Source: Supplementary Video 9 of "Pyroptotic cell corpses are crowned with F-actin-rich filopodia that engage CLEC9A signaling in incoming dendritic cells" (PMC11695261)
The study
The authors activate inflammasomes (protein complexes that can trigger pyroptosis, an inflammatory form of cell death) in macrophages, film the cells, and ask how cell structure and actin behave.

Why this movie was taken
It is one of two lattice light-sheet examples made to see a single cell live in three dimensions. The cell is a mouse bone marrow-derived macrophage, primed with LPS and given nigericin (5 µM, activates NLRP3); imaging began immediately. Green is PLCδ-PH-GFP, a probe for the lipid PIP2 that labels the plasma membrane. Magenta is SiR-actin (1 µM), a dye for F-actin added together with nigericin. One panel: a 3D volume rendering, deconvolved, with nonlinear brightness adjustment (gamma 2), so intensities are not linear. Each two-colour volume took about 12 s. The rainbow bar at the bottom is labelled 'Time point' and shows progress through the series; its colours are not a signal in the cell. Small axes at lower left show orientation. No clock or scale bar is visible.

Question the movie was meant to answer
How do the shape, plasma membrane and F-actin signal of a macrophage change over time after nigericin, and where on the cell?

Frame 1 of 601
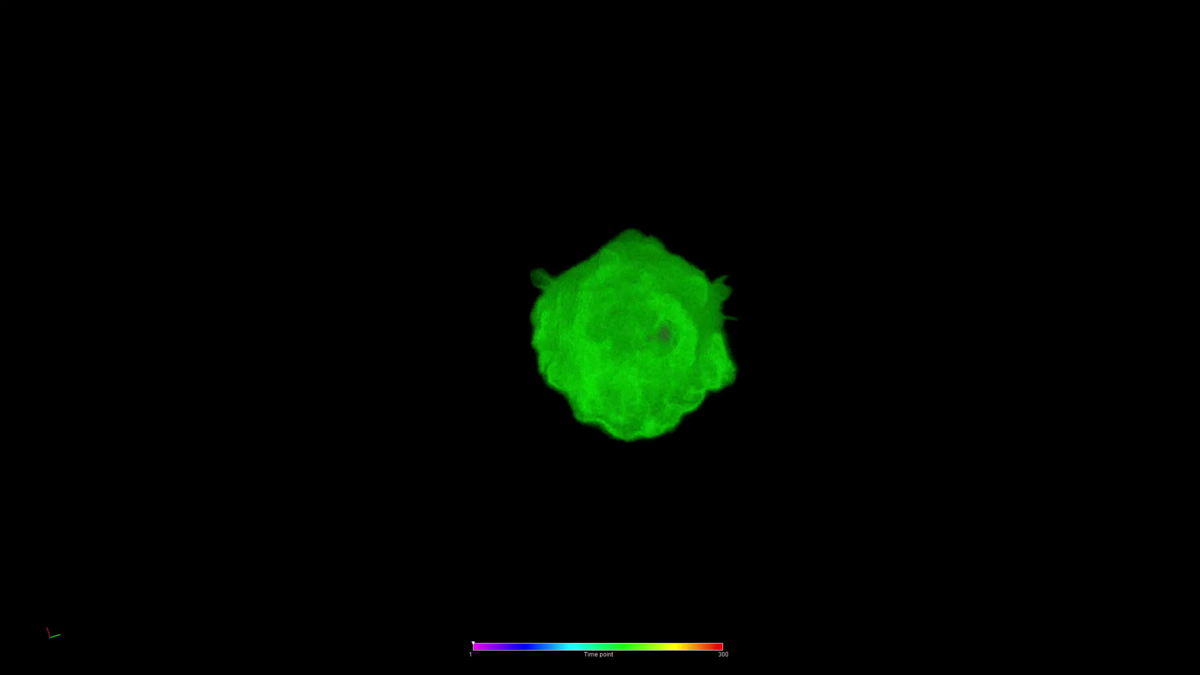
This LPS-primed macrophage is still intact and well spread at the start of nigericin exposure. A thin actin cortex normally supports its plasma membrane, and actin polymerisation pushes out ruffles and thin protrusions. PIP2 in the inner leaflet helps to anchor that cortex and to recruit actin regulators, so the PLCδ-PH probe reports both the membrane's outline and its lipid state. From other work, priming raises NLRP3 and pro-IL-1β; nigericin then lets potassium leave the cell, NLRP3 assembles with ASC, and caspase-1 cleaves gasdermin D, which forms plasma-membrane pores. The experiment asks how membrane and F-actin change, and where, as this response develops.

For now, PLCδ-PH covers a continuous surface, with brighter folds along the scalloped margin that are probably ruffles, and a few short spikes project from the edge, as expected of an active cortex. I see no ballooning or large blebs, so there is no visible sign of pyroptosis. One small off-centre patch, greyish in the overlay, carries a clear local SiR-actin signal; it could be an actin focus, dye taken up into a vesicle or a dye particle. SiR-actin is otherwise almost undetectable, but this does not mean F-actin is missing: the dye was added with nigericin and must still enter and bind, so early gains in its signal may partly reflect loading.

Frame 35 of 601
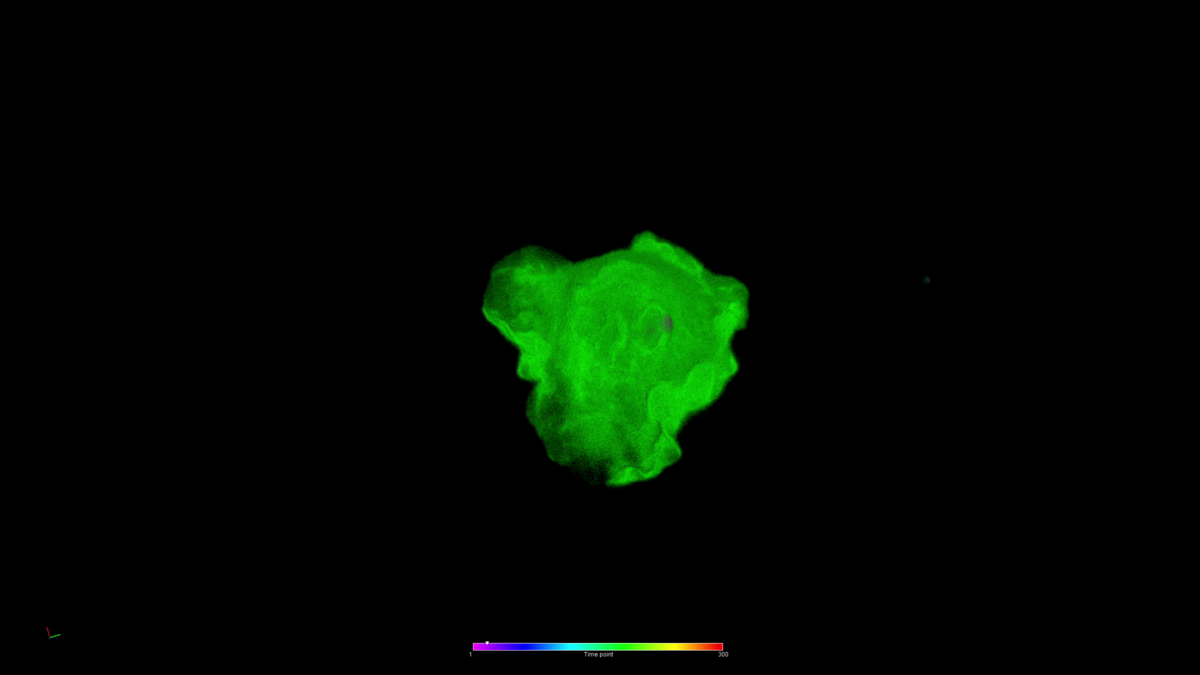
The macrophage is still living and motile: over roughly three and a half minutes (about 17 volumes at 12 s each) it changes from a compact, spiky disc to a lobed cell covering nearly half as much area again. Its fine spikes disappear first. A broad sheet then pushes out from one side, and a second follows from a neighbouring side, while the opposite margin folds into bright ruffles. The sheets are faint, streaked and ragged, unlike smooth, round blebs, so they are probably lamellipodia driven by Arp2/3-branched actin. Their weak PLCδ-PH signal probably reflects thinness, exaggerated by the gamma setting, although locally lower PIP2 is possible.

This remodelling requires working actin and energy supply, so lytic failure has not begun; whether nigericin triggers it or it is ordinary motility cannot be told here. SiR-actin remains nearly undetectable even in these sheets, consistent with incomplete loading. The greyish patch persists beside a curved membrane ridge and brightens somewhat in SiR-actin, so dye can be concentrated at one site while the cortex stays unlabelled.

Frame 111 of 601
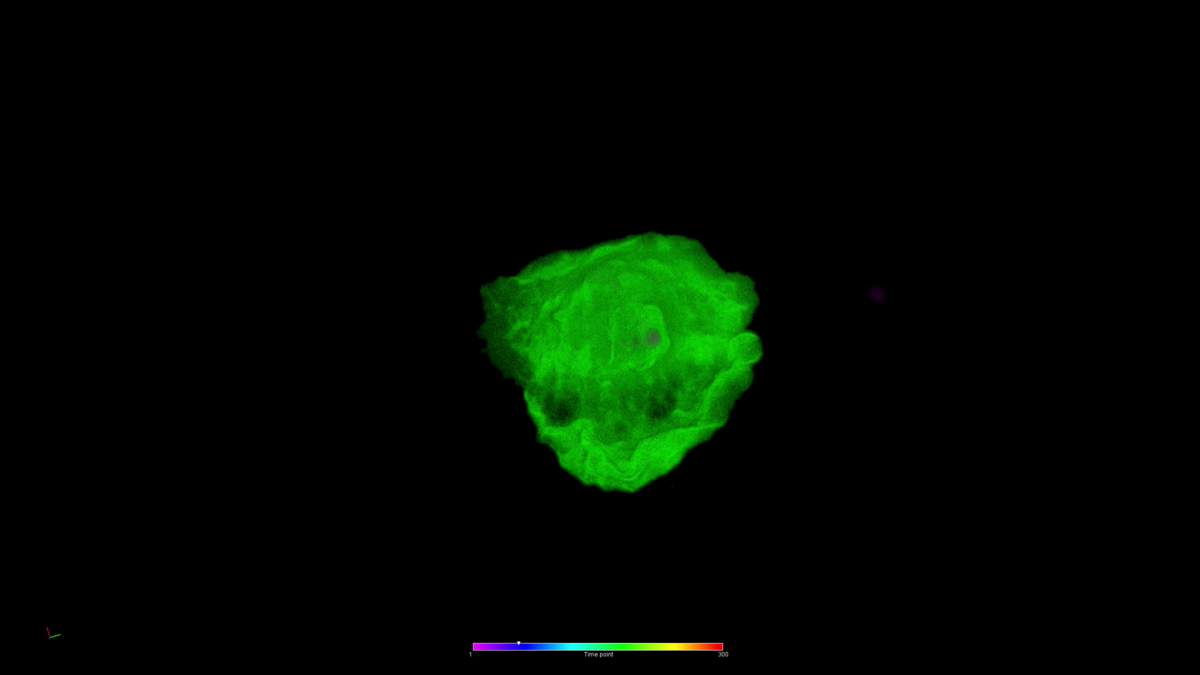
Over the next seven and a half minutes or so, the macrophage keeps remodelling its edge while its body stays in place, so it is probing its surroundings more than migrating. The flank sheet seen earlier withdraws, then a thin veil spreads again on that side. The neighbouring margin repeatedly extends and folds into a PLCδ-PH-bright rim, with dim zones behind it that are probably thin lamella. These cycles fit Arp2/3-driven protrusion alternating with retrograde flow and myosin pulling, though neither is measured here. The continuous membrane and lack of ballooning give no sign of lysis; they do not exclude inflammasome assembly or early gasdermin pores, which PLCδ-PH cannot report.

The curved central ridge widens into a ring beside the persistent greyish patch. This may be a dorsal fold or forming macropinocytic cup, with the patch perhaps focal actin or dye held in a vesicle. A second group of much fainter SiR-positive spots appears nearer the edge of the domed body. SiR-actin still shows no cortical network, although a faint spot appears away from the cell, possibly debris or a neighbour.

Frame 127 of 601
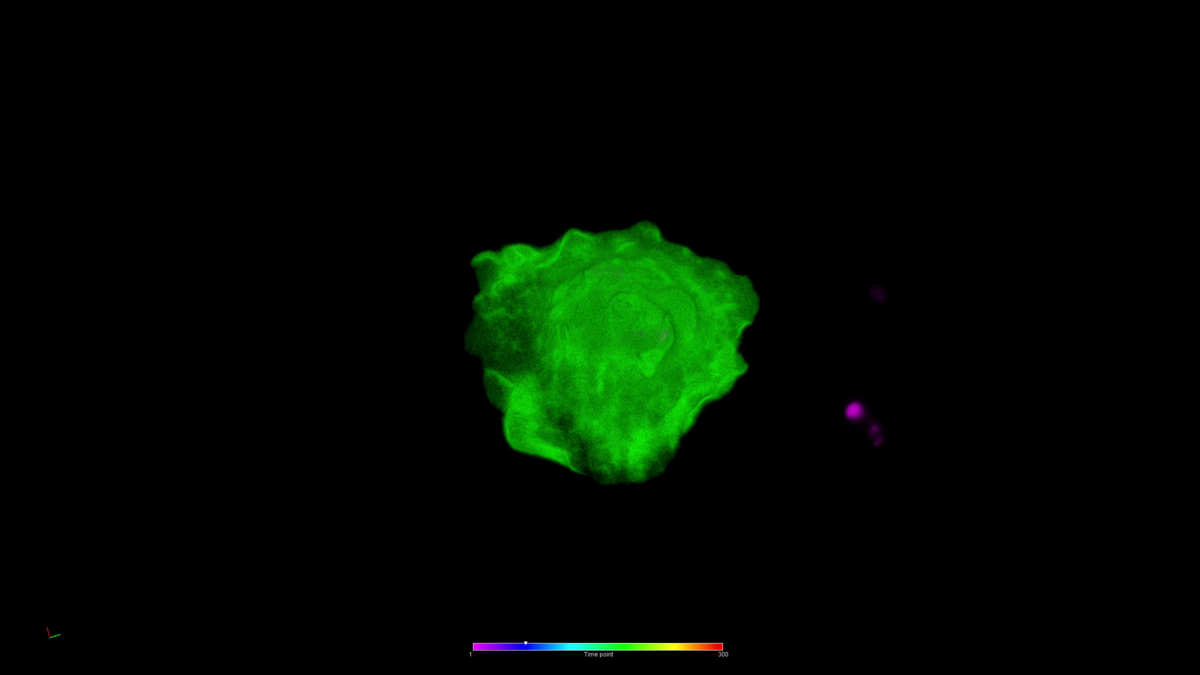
Over about a minute and a half, the macrophage shifts its protrusive activity around its perimeter. The distal lobe narrows and its folded rim compacts as the two dim zones behind it largely fill in, suggesting thin lamella being drawn back and thickened. The adjacent flank then pushes out a broad lobe within roughly 12-25 s, edged with a PLCδ-PH-bright fold, while small ruffles scallop the opposite margin. The new lobe quickly flattens and stays continuous with the sheet, so Arp2/3-driven ruffling is likelier than blebbing, although its smooth outline keeps a brief bleb possible. The cell is not visibly swelling or rupturing.

The central ring reshapes into an open, curled fold. The greyish patch becomes hard to see, mainly because PLCδ-PH brightens over it; its SiR-actin signal dims by about a quarter but stays in place, so it remains a stable focus. SiR-actin-channel particles travel past outside the cell, probably drifting debris or dye aggregates. The macrophage still shows no clear cortical SiR-actin signal, consistent with poor loading or display thresholding.

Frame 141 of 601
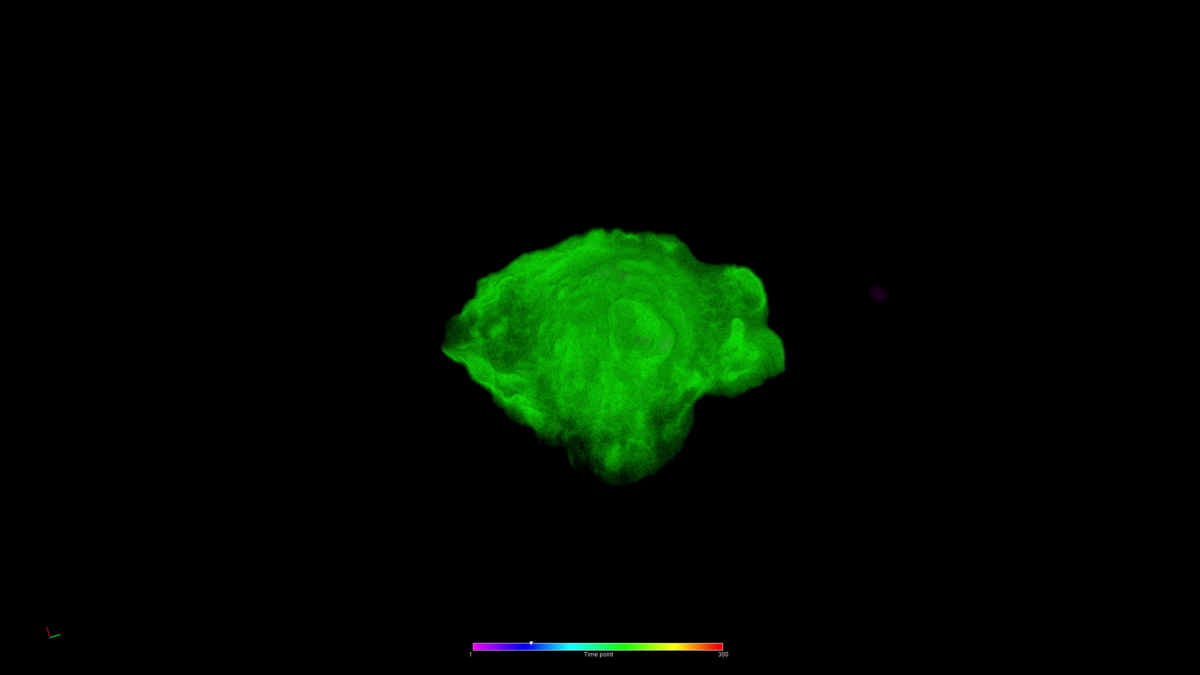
Over about 85 s, the macrophage turns from a scalloped, rounded sheet into a cell stretched between opposing protrusions. On one flank, the folded ruffle collapses toward the body as a rounded veil spreads beside it, then narrows to a point with a PLCδ-PH-bright border. On the opposite side, one lobe extends and gains a bright rim, then a second pushes out next to it with an upright fold between them. The notch that deepens below could reflect local retraction or simply the lobes advancing around it. Arp2/3-driven protrusion with myosin pulling remains the likeliest engine, while a smooth bulge that comes and goes within about 50 s could be a bleb. The cell shows no sustained ballooning.

The central curl closes into an oval. This fits a closing dorsal cup, but nested contours around it could also be rendering terraces on the domed body. The greyish patch keeps its place at the oval's rim while its SiR-actin signal falls further, under bright PLCδ-PH. Cortical SiR-actin remains undetected.

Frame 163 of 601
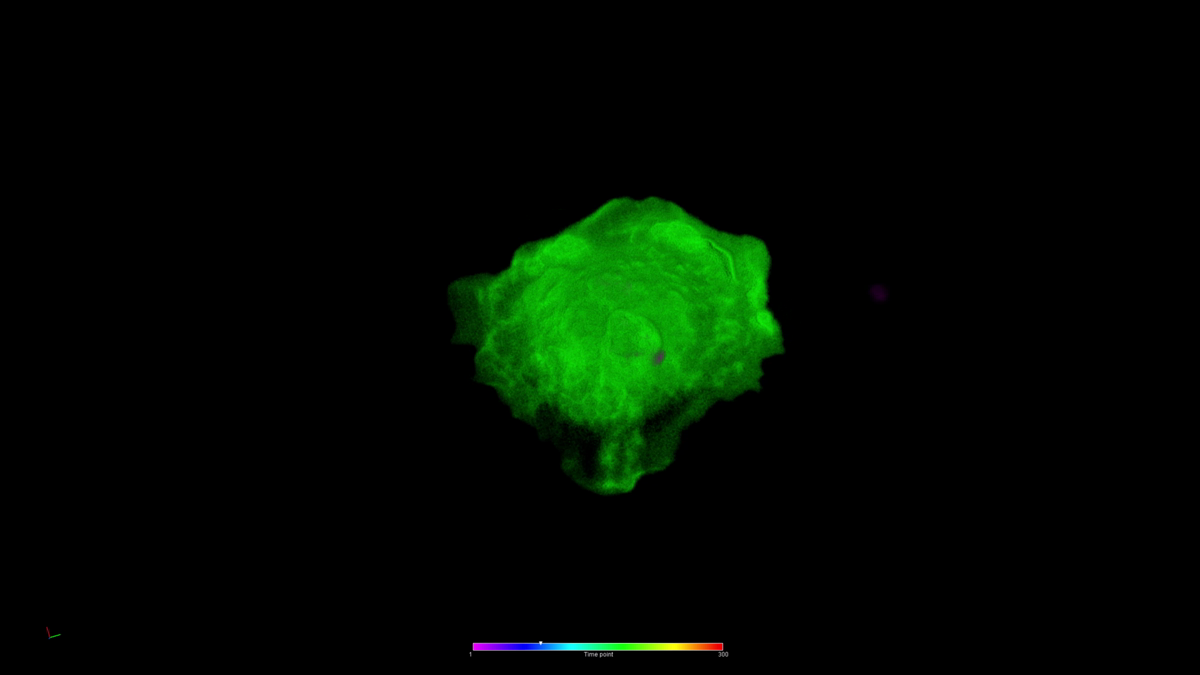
The macrophage now bulges and then spreads on the same margin. Within about 25-45 s, two smooth domes swell from a previously quiet edge while the neighbouring lobe broadens. Their roundness and speed fit blebs, where pressure lifts membrane off a weakened cortex, better than earlier bulges did, though upfolded ruffles remain possible. Over the next 80 s or so, they do not balloon. Thin membrane spreads around and between them, leaving them as PLCδ-PH-bright mounds inside an angular front with a sharp fold. Probably Arp2/3-driven lamella overtakes them, so the cell still controls its cortex and lysis is not evident. A veil also reopens on the opposite flank, and the trailing lobe thins into streaks before its tip widens.

The greyish patch brightens again, nearly doubling its SiR-actin signal as the PLCδ-PH over it weakens, and stays at the oval's rim. A cell-attached focus is likely, whether actin, dye held in a vesicle or a particle caught at the surface. Cortical SiR-actin remains undetected.

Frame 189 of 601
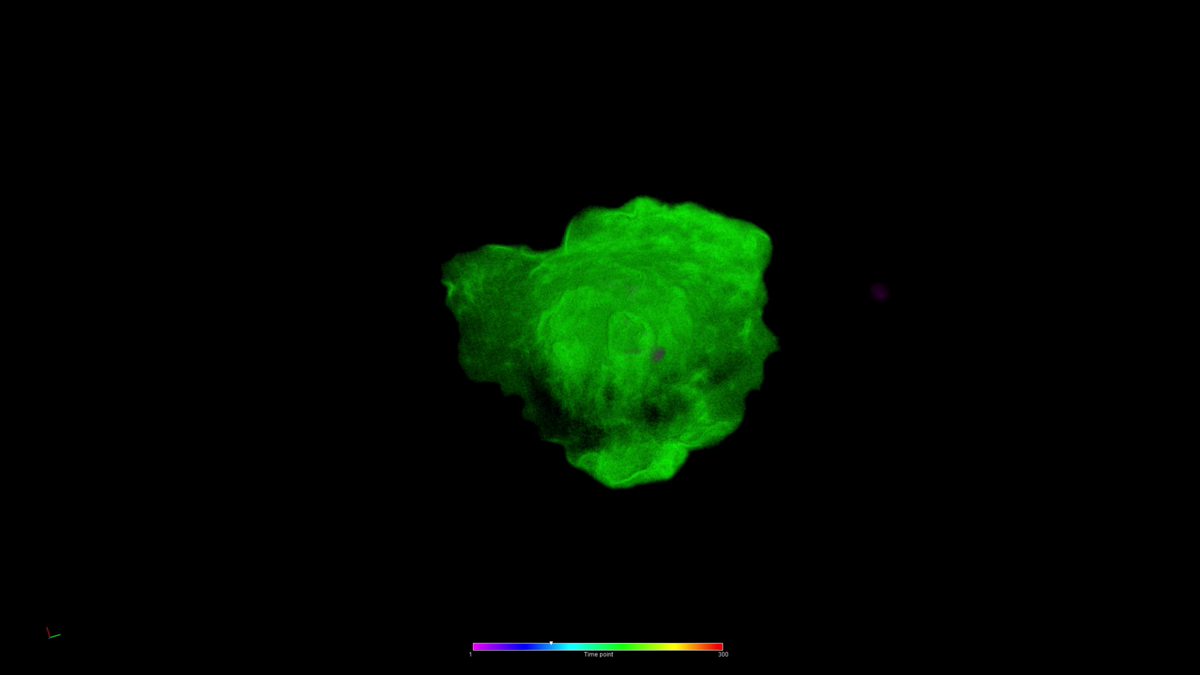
The macrophage spends about two and a half minutes spreading on several sides at once, converting the narrow, streaked lobe of the last note into a broad fan. The lobe's tip widens and curls into a PLCδ-PH-bright crescent within about 50 s, then the adjacent flank fills in more slowly. The dim, streaked zone behind the crescent persists, as expected of thin lamella behind an upfolded ruffle. On the opposite side, the former domes merge into a folded front from which a broad, scalloped sheet advances, so they resolved without ballooning. A neighbouring veil folds back, then re-extends within roughly 25 s and keeps widening, while a pointed side protrusion comes and goes. Probably Arp2/3-driven protrusion continues to alternate with retraction, with no visible lysis.

The central oval barely changes, making a macropinocytic cup less likely than I suggested; a stable surface contour over the nucleus or a rendering edge fits better. The greyish patch stays at its rim, supporting a fixed focus or trapped particle. Cortical SiR-actin remains undetected.

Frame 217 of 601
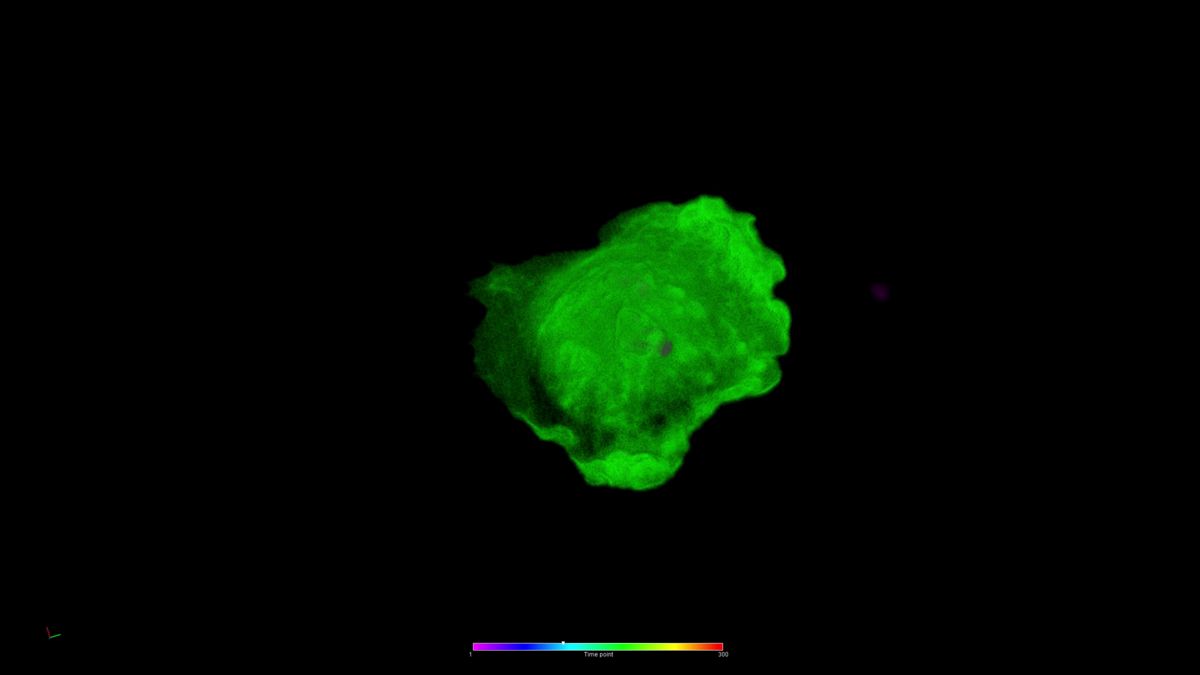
The macrophage spends nearly three minutes folding back the broad sheet it had just advanced and pushing out smaller lobes in its place. Within about 55 s, the sheet's lower flank rolls up into a straight, PLCδ-PH-bright rim that retreats toward the body, while an upright ridge forms behind the adjacent margin; myosin pulling and retrograde flow probably drive this. A single rounded lobe then emerges over roughly 30 s, and by the end several smooth bulges scallop that side. Blebs on a locally weakened cortex could look like this, but so could folded Arp2/3-driven ruffles; none balloons, so lysis is still not evident.

The opposite fan shortens and stays dim, consistent with thin lamella, while its neighbouring edge folds and the distal lobe compacts into a bright crescent. The central oval lengthens and widens, so I overstated its stability; a changing surface contour fits better. The greyish patch remains beside it, and cortical SiR-actin is still undetected.

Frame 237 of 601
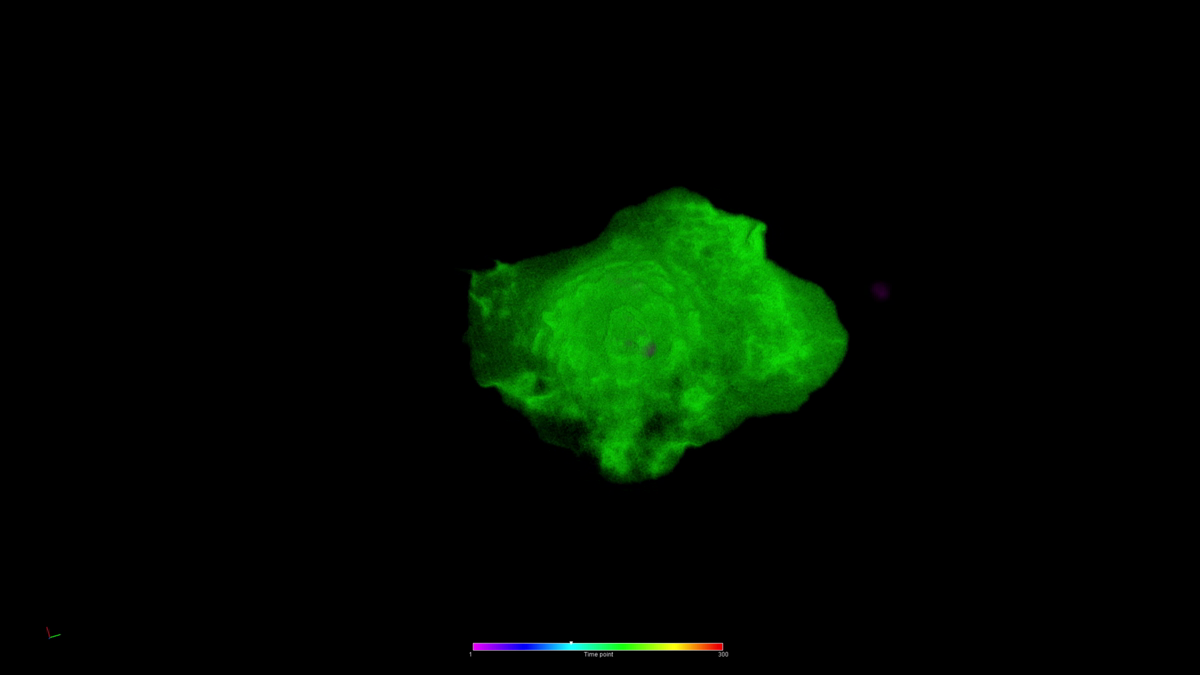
The macrophage switches one margin from folding to fast spreading within about two minutes. In the first minute, the scalloped bulges merge into a continuous, PLCδ-PH-bright folded band with a sharp inner edge, which favours ruffles over separate blebs. A small nub then breaks out from the band, rounds into a lobe within about 20 s, and over the next 40 s or so widens into a broad, dim-edged fan that joins the flank below. The rounded start could be pressure-driven, but the flattening and sideways spread fit an Arp2/3-driven lamellipodium taking over. The old fold dissolves into diffuse patches behind the new front, so its membrane may be feeding the expansion.

Meanwhile, the bright crescent on the distal lobe breaks into patches, and the opposite fan gains small folds. The greyish patch and central oval shift slightly together, suggesting that the patch is attached to the cell. Cortical SiR-actin remains undetected, and the cell shows no sustained ballooning or visible lysis.

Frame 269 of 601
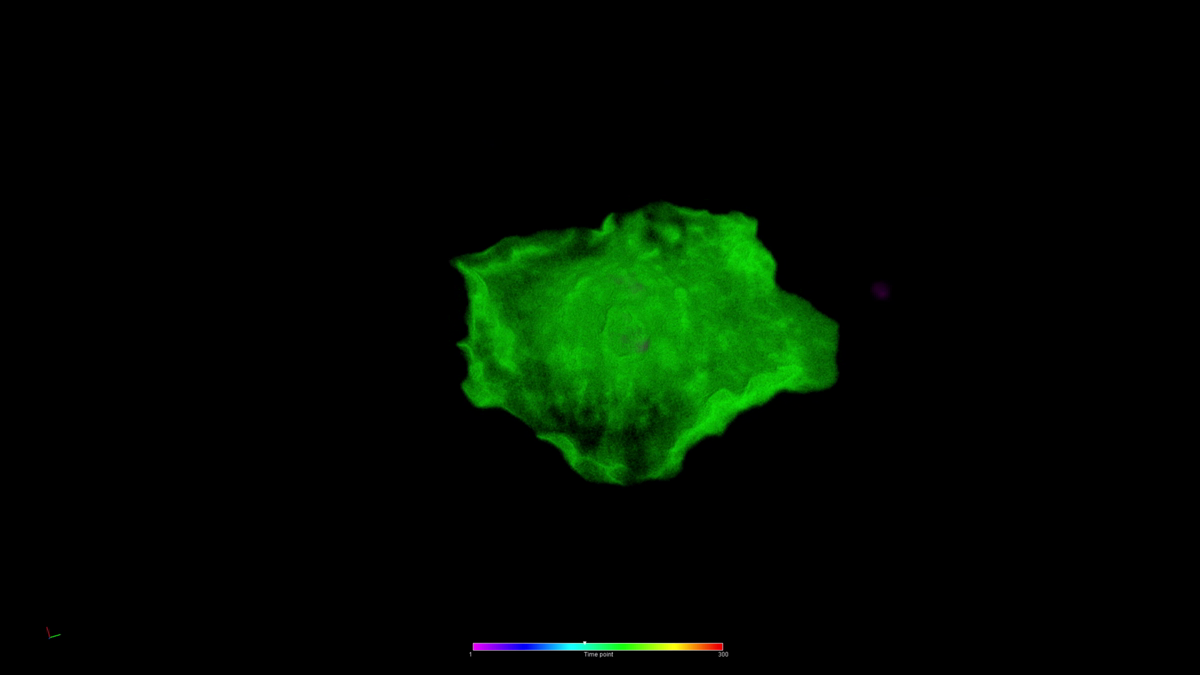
The macrophage moves from spreading to folding back much of its margin over about three minutes. The recently expanded fan pushes its lower flank out for some 65 s, then rolls it within another minute into a PLCδ-PH-bright band along a concave edge, leaving a narrow, blunt lobe. Retrograde flow and myosin pulling probably drive this reversal. On the opposite lower flank, a fold swells within about 65 s into a smooth, bright mound, which flattens and merges into a ruffled margin, so a folded ruffle or brief bleb fits better than pyroptotic ballooning.

Between these flanks, the bright patches on the distal lobe disperse as a thin, radially streaked sheet fills the neighbouring gap and later upfolds at its rim. Its dim zone probably reflects thin lamella, although local PIP2 loss remains possible. The greyish patch persists beside the oval, and the fainter SiR-positive spots over the dome become easier to see without growing much brighter. No cortical network or visible lysis is evident.

